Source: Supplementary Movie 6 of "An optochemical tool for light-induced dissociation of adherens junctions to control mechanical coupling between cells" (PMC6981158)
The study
The authors use human epidermoid carcinoma cells (A431) knocked out for α-catenin, which normally links the adhesion protein E-cadherin to actin. The cells express a tailless E-cadherin carrying a Halo tag and a truncated α-catenin carrying a SNAP tag. A small molecule, the dimerizer Ha-pl-BG, is designed to join the two tagged proteins, and light is designed to cut it. The authors test what this link does to cell contacts and collective movement.

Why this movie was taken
It is the negative control, with no dimerizer added, for a companion movie of dimerizer-treated cells. Cells were grown to confluence inside a silicone insert on a glass-bottom dish, and the insert was then removed. Imaging began 1 h later. Single panel, phase contrast, 10x objective, no fluorescence shown; the cell sheet is on the left and cell-free glass on the right. One frame every 5 min; the printed clock runs from 00:00 to 08:00 h. Scale bar 200 µm.

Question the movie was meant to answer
Without dimerizer, how do the cells of the sheet and its edge move once free space is available, and how coordinated is the movement?

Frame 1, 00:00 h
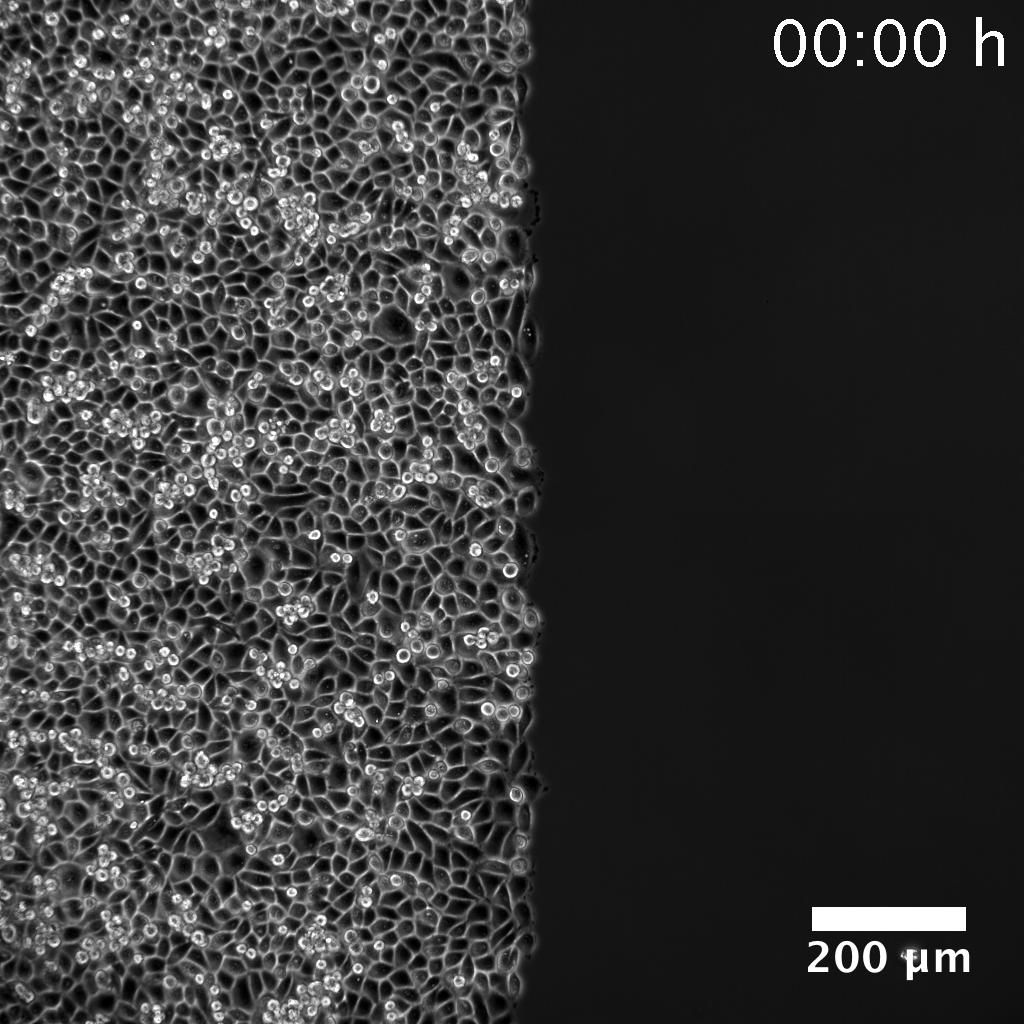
These A431 carcinoma cells are packed into a confluent sheet, but the adhesion that would normally make the sheet mechanically continuous has been taken apart. In ordinary epithelia, E-cadherin binds its counterpart on the neighbouring cell, and α-catenin, through β-catenin, ties it to actin, so that pull from one cell reaches the next. Here α-catenin is knocked out, and the tailless E-cadherin-Halo and truncated, presumably actin-binding, SNAP-α-catenin have no dimerizer to join them. Cells can still crawl by actin protrusion and substrate adhesion, so the experiment asks how they use free space when this coupling is missing.

One hour after insert removal, the sheet still keeps the straight border moulded by the silicone wall, and no cells have detached onto the bare glass. Some edge cells lie elongated along the border, and few show an obvious broad protrusion, so directed spreading has barely begun. Behind them, polygonal cells press together with no visible gaps; this shows crowding, not strong junctions, which phase contrast cannot report. Many small, rounded, refractile cells sit singly or in clusters, probably loosely attached on top of the layer; some may be dividing or dying, which one frame cannot separate.

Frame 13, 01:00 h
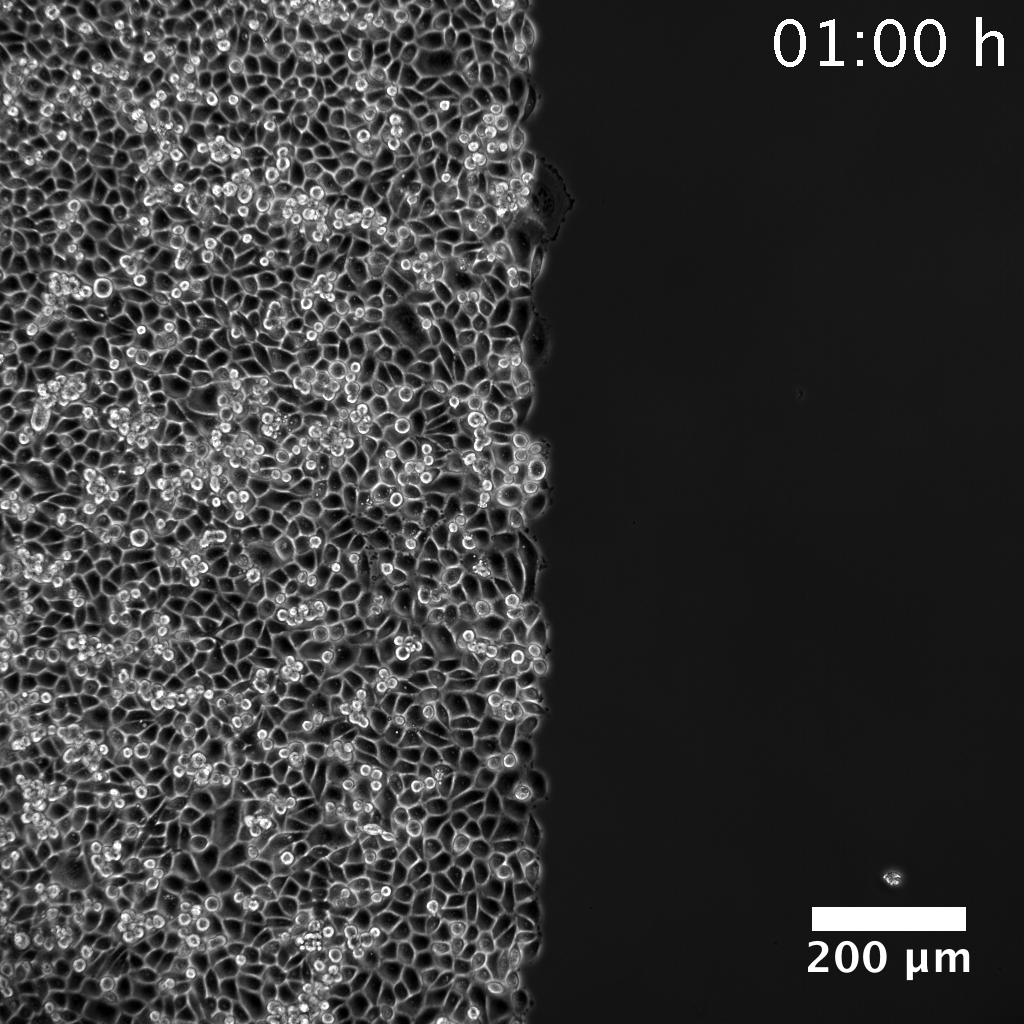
The edge cells have begun to spread onto the glass, but mostly one by one. Most of the border has moved forward by at most about one cell width and is now gently scalloped. One edge cell has steadily enlarged a thin, flat lamella to tens of micrometres beyond its neighbours, and the cells beside it have not visibly been drawn out with it. Free space is probably letting Rac- and Arp2/3-driven actin protrusion act there, which needs substrate adhesion but not α-catenin. One hour is too short to say that pull fails to pass between cells.

Behind the edge, cells near the border drift forward by about 10 µm, but the drift fades to roughly 1 µm beyond 250 µm, so no sheet-wide flow is apparent yet. The layer stays closed while cells both divide and die. A large cell near the mid-border rounded at 00:15 and split into two between 00:45 and 00:55, and smaller rounded cells nearby also split in two. Another large rounded cell broke up into a cluster of blebs within minutes, which is probably apoptosis. The rounded cells are therefore a mixture of dividing and dying cells and probably others lying on top.

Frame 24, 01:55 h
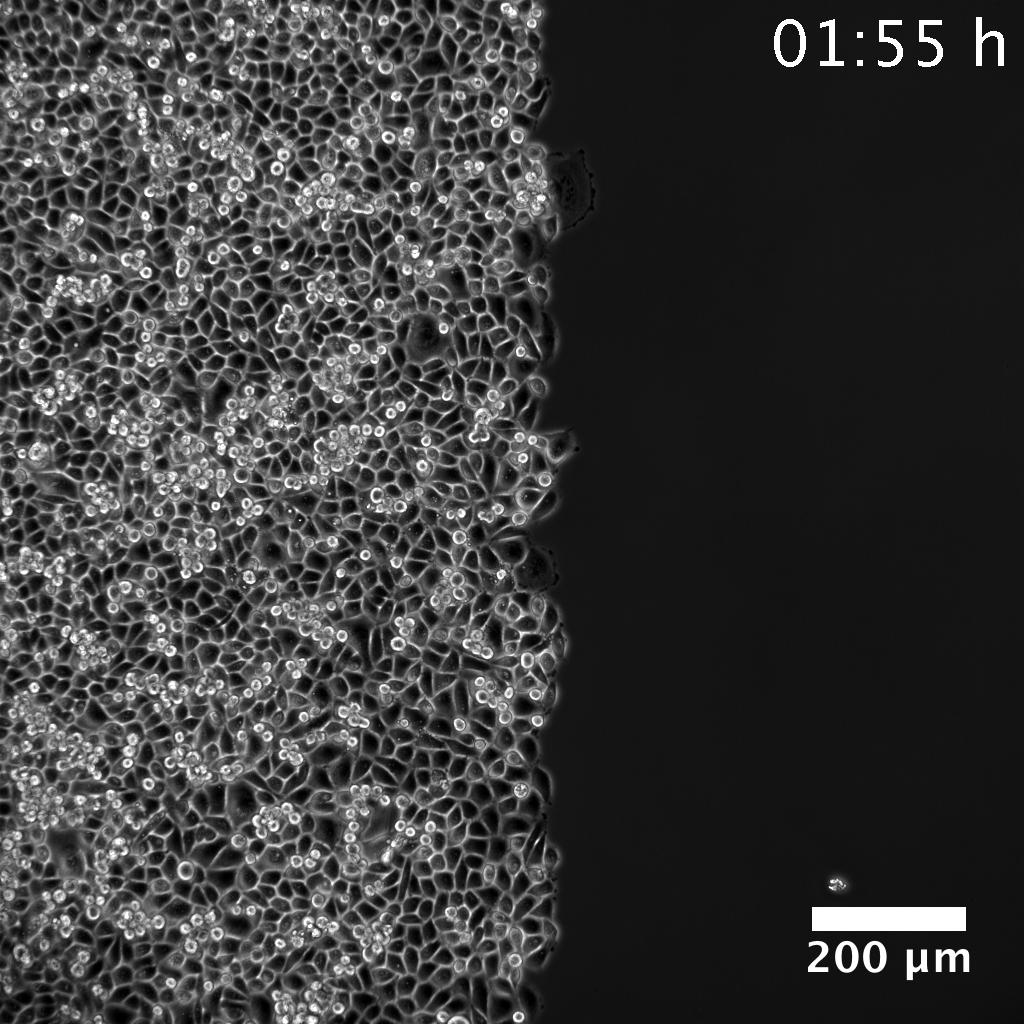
The edge is now advancing along most of its length, but unevenly, at roughly 10 to 20 µm over this interval. The first protruding cell has pushed its ruffled margin about 25 µm farther and brought its cell body out behind the lamella. It is therefore migrating as well as spreading, which takes new substrate adhesion and probably myosin-driven pull on its rear. Its neighbours still lag, and it is not clearly detached. Two more edge cells farther along the border have pushed out, one pointed and one broad and flat, so protrusion starts at separate sites.

Within the layer, the very large cell near the front moved about 20 µm toward the free space, and a rounded cluster at the edge moved forward too, while clusters deeper inside barely shifted. This supports movement fading with depth. Cells near the front may simply be relaxing into space vacated ahead; this need not require α-catenin coupling, though weak residual adhesion could contribute. The layer remains closed.

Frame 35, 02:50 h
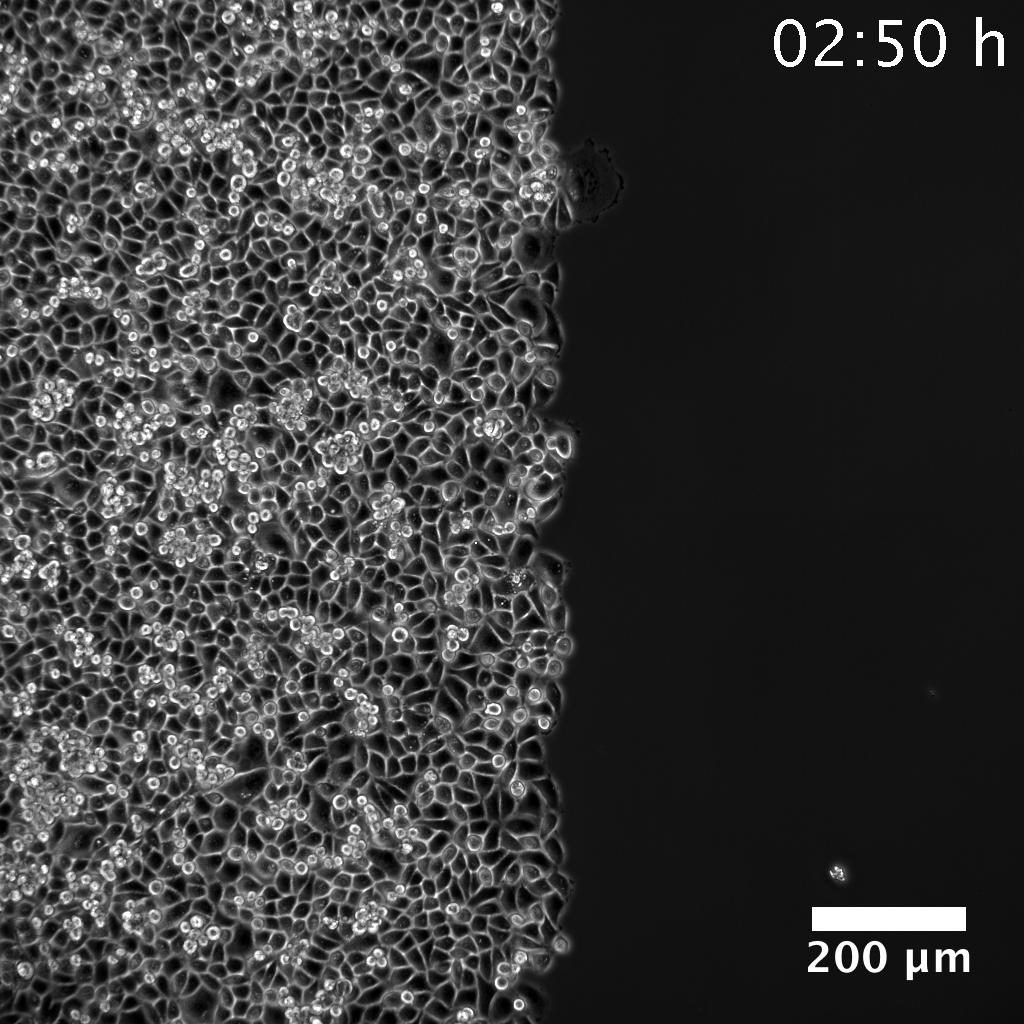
The edge is still creeping forward, by roughly 10 to 15 µm over most of its length, while its protrusions persist or turn separately. The first migrating cell keeps its polarity: its ruffled lamella and body have moved another 30 to 40 µm, and narrow processes or elongated cells now span toward its rear. Those could mean weak residual adhesion or simply a neighbour crawling into the vacated space, but no broad group follows. The pointed cell did not hold its direction: it stretched along the border, drew its body into a compact shape behind a broad ruffled fan by 02:20, and was bean-shaped by 02:50, so its polarity was repeatedly re-set. The broad cell no longer stands out because the border beside it has caught up.

Behind the front, forward drift has spread back into the sheet: cells within about 400 µm of the edge moved 6 to 9 µm on average, and only those deeper moved less, about 3 µm. Neighbours differed widely around that average. Two rounded cells near the edge each split into two small rounded cells, at 02:15 and about 02:35. Their surfaces look blebbed, so I read these as divisions, although one product may be dying; the surrounding layer stayed closed.

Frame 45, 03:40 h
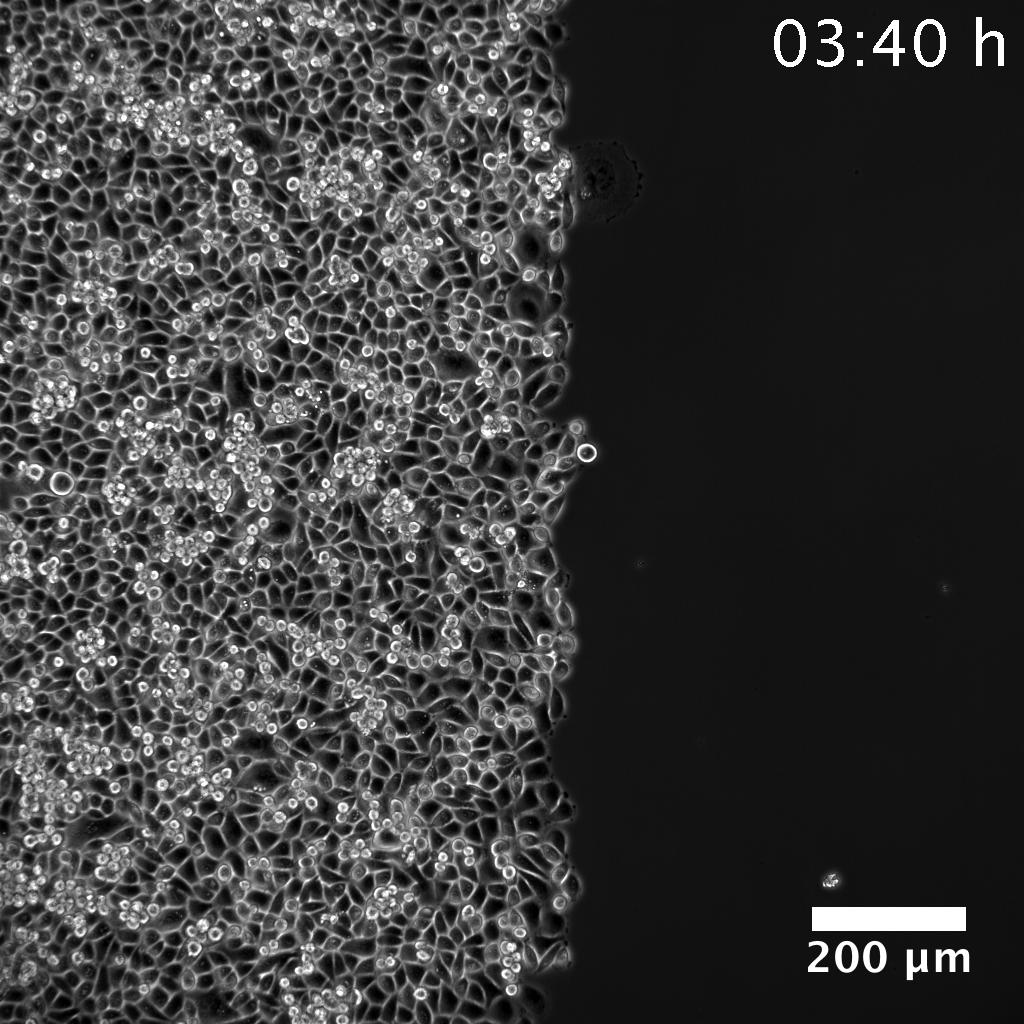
The sheet still advances through separately protruding edge cells, but the layer behind them is creeping the same way. The first leader has pushed its lamella about 25 µm farther and its body 15 to 20 µm, while most of the border gained only about 10 µm. The elongated cells or processes reaching its rear are less evident, with compact cells behind it now, so any link there was probably transient; a thin contact cannot be excluded.

The foremost mid-border cell rounded up at 03:10, stretched again by 03:20, then became a bright sphere at 03:30, extending over the glass. This could be mitotic rounding, when cells weaken substrate adhesion and stiffen their cortex, but such quick reversal also fits a contractile, weakly attached cell; no division is visible. Deep in the layer a very large flat cell also drew into a sphere by 03:35.

Forward drift averaged about 6 µm close to the edge, 8 to 11 µm between 130 and 400 µm behind it, and 3 µm deeper. One very large cell moved about 20 µm forward and as far along the border, while two others beside the edge nearly stalled. Depth alone therefore does not set movement. Such local differences fit poor force transmission, although crowding could also cause them.

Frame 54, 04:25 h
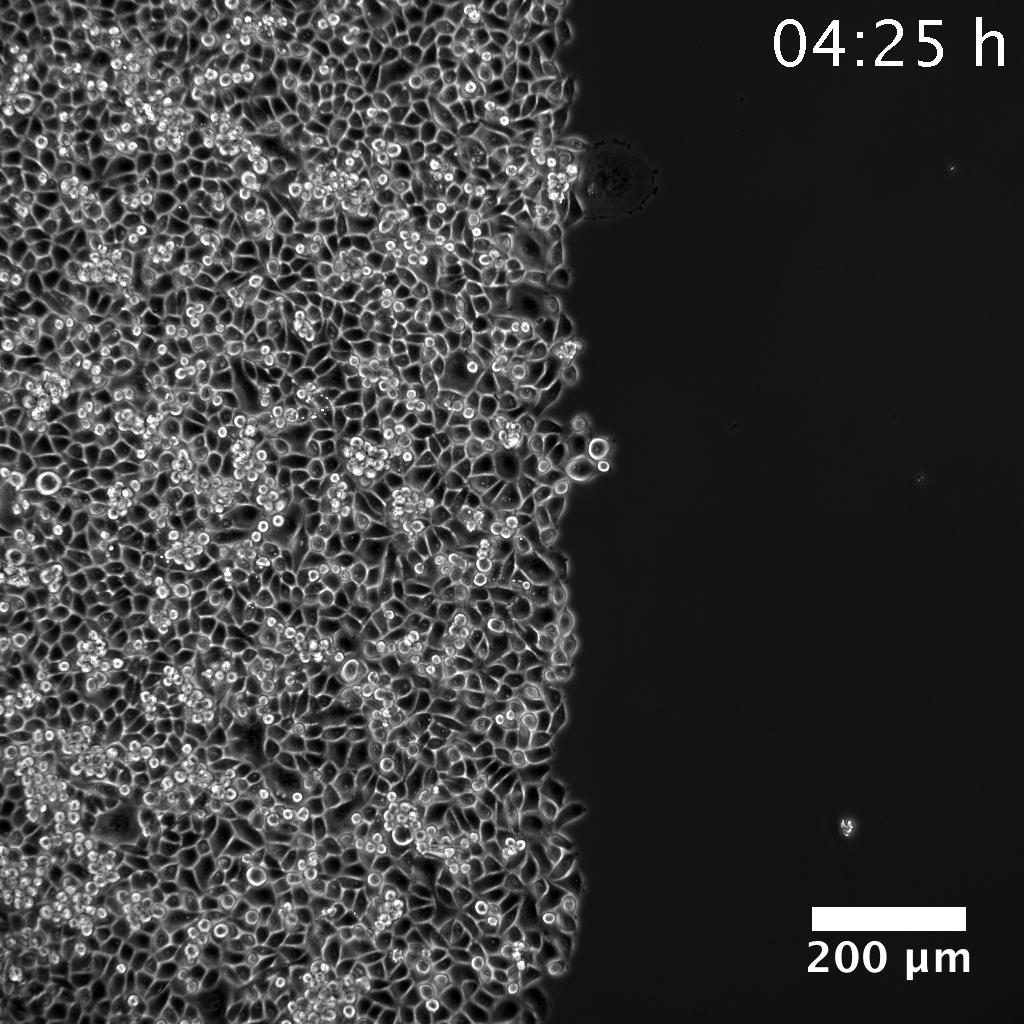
The sheet keeps creeping forward through separate protrusions, and the leader still has not recruited a cohort. Its ruffled lamella advanced about another 20 µm and its body 10 to 15 µm, slower than before. A thin process lies along one flank, but no broad group follows. Elsewhere the border gained roughly 0 to 15 µm, with a bit more toward the lower end, where pointed cells reach onto the glass.

The mid-border sphere is still undivided and close to the cells around it, but it became oval around 03:45 to 03:55 and again at 04:15 before rounding up. Prolonged mitosis remains possible, but this changing outline fits a contractile or loosely attached cell equally well. At a second edge site, a cell rounded by 04:10 and now looks lumpy, as if blebbing and probably dying; the border there did not open. The very large cell that rounded deep in the layer stays a smooth sphere, probably in mitosis.

Inside the sheet, forward drift now predominates: it averaged about 7 to 11 µm within 400 µm of the edge and 4 µm deeper, and only about one tenth of tracked spots moved backward. Neighbours still moved by very different amounts. That uneven motion on a shared drift fits weak coupling, but phase contrast cannot measure force transmission.

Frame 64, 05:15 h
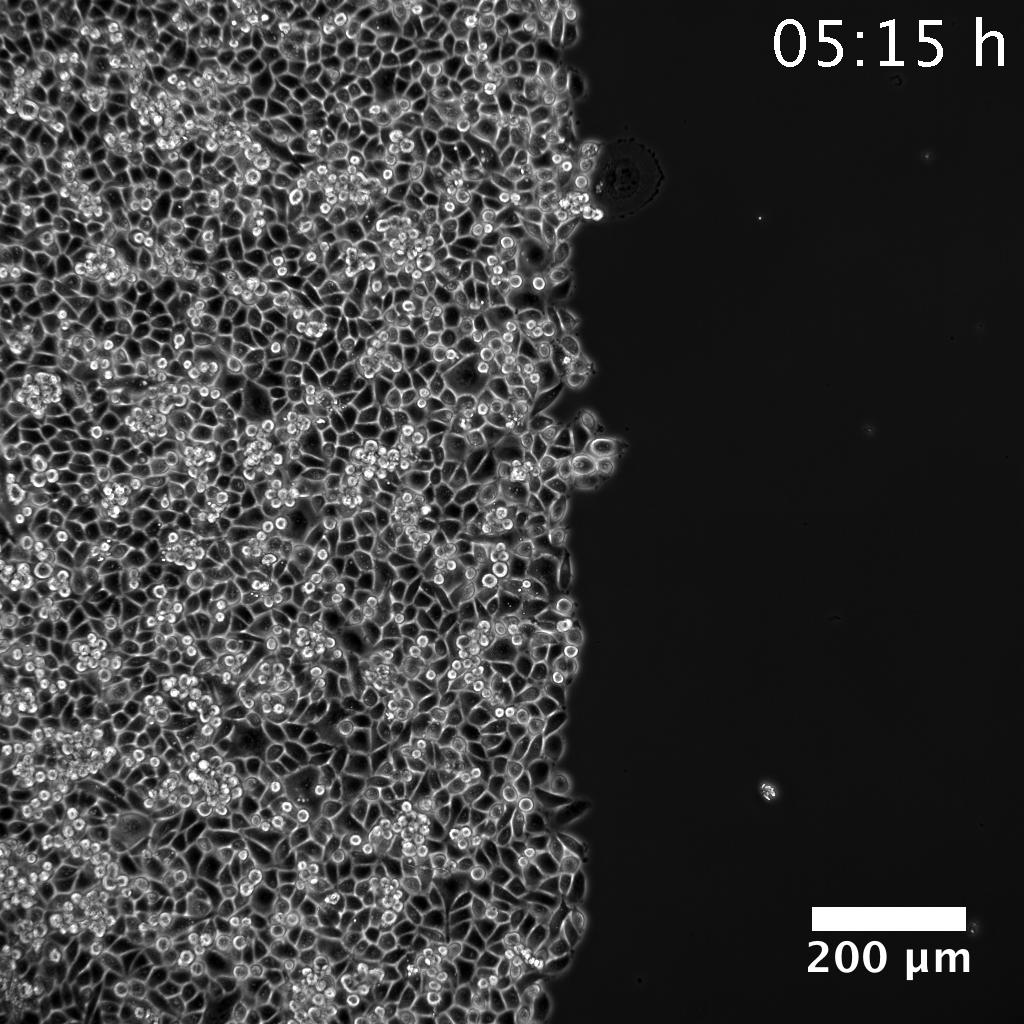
The sheet continues to creep without a collective front, and its leader is losing its advantage. The leader's ruffled margin gained only about 10 µm and its body 10 to 15 µm, while rounded and compact cells behind it moved roughly 20 to 30 µm and now crowd its rear and flanks. They may be crawling, or being carried on cells below; being pulled by the leader cannot be excluded, but no broad cohort extends behind it.

The mid-border sphere stayed round until 04:50, then spread a thin skirt, became polygonal by 05:00 and flattened into one elongated cell reaching onto the glass. It recovered without visibly dividing, which argues against death; it was either a reversible contraction or a failed mitosis. By contrast, the very large sphere deep in the layer cleaved at 04:50 into three rounded daughters. A three-way split points to a multipolar spindle and probably extra chromosomes; in other cancer lines, polyploid cells can divide this way (PMC6721694).

Elsewhere the border gained about 0 to 20 µm. The layer drifts with it: cells moved forward by about 8 to 12 µm within 400 µm of the edge and 4 µm deeper, while the very large cells near the front varied from almost none to about 10 to 15 µm. The sheet therefore has a slow average flow, in which individual cells keep little common pace.

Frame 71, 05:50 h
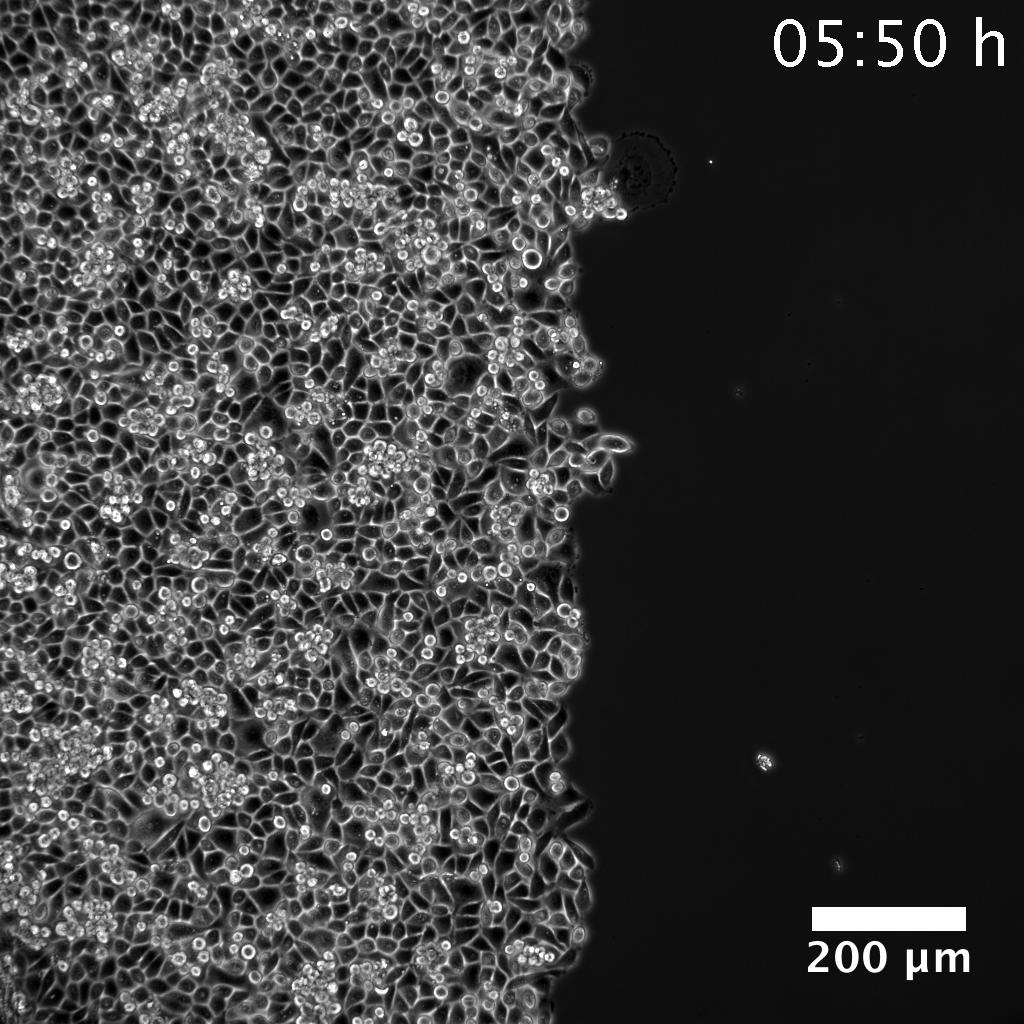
The mid-border protrusion is being reshaped by its own cells. The compact group there has spread into flat, rounded and spindle-shaped cells, and its foremost cell, the former sphere, has elongated and reached about 15 µm farther. Most dark patches between the bright outlines are bounded like thin, flat cells, so they do not show open gaps. Each cell probably pulls on its own substrate adhesions, and without the cadherin-actin link little may hold neighbours in step, but the group has not left the sheet.

The leader regained some speed: its ruffled margin and body both moved 15 to 20 µm, so lamella and rear advance together. The small rounded cells behind it moved 20 to 30 µm and now overlap its rear flank; they could be riding on it or on cells beneath, so this is not clear recruitment. Another edge cell near the upper end has enlarged a small ruffled lamella independently.

Elsewhere the border gained about 0 to 15 µm. Inside, average forward drift was about 6 to 7 µm within 400 µm of the edge and 4 µm deeper, with some clusters moving 10 to 20 µm and others barely, so movement is shared in direction but patchy. Close behind the front, a very large flat cell pulled itself into a bright sphere at 05:45 to 05:50, probably entering mitosis.

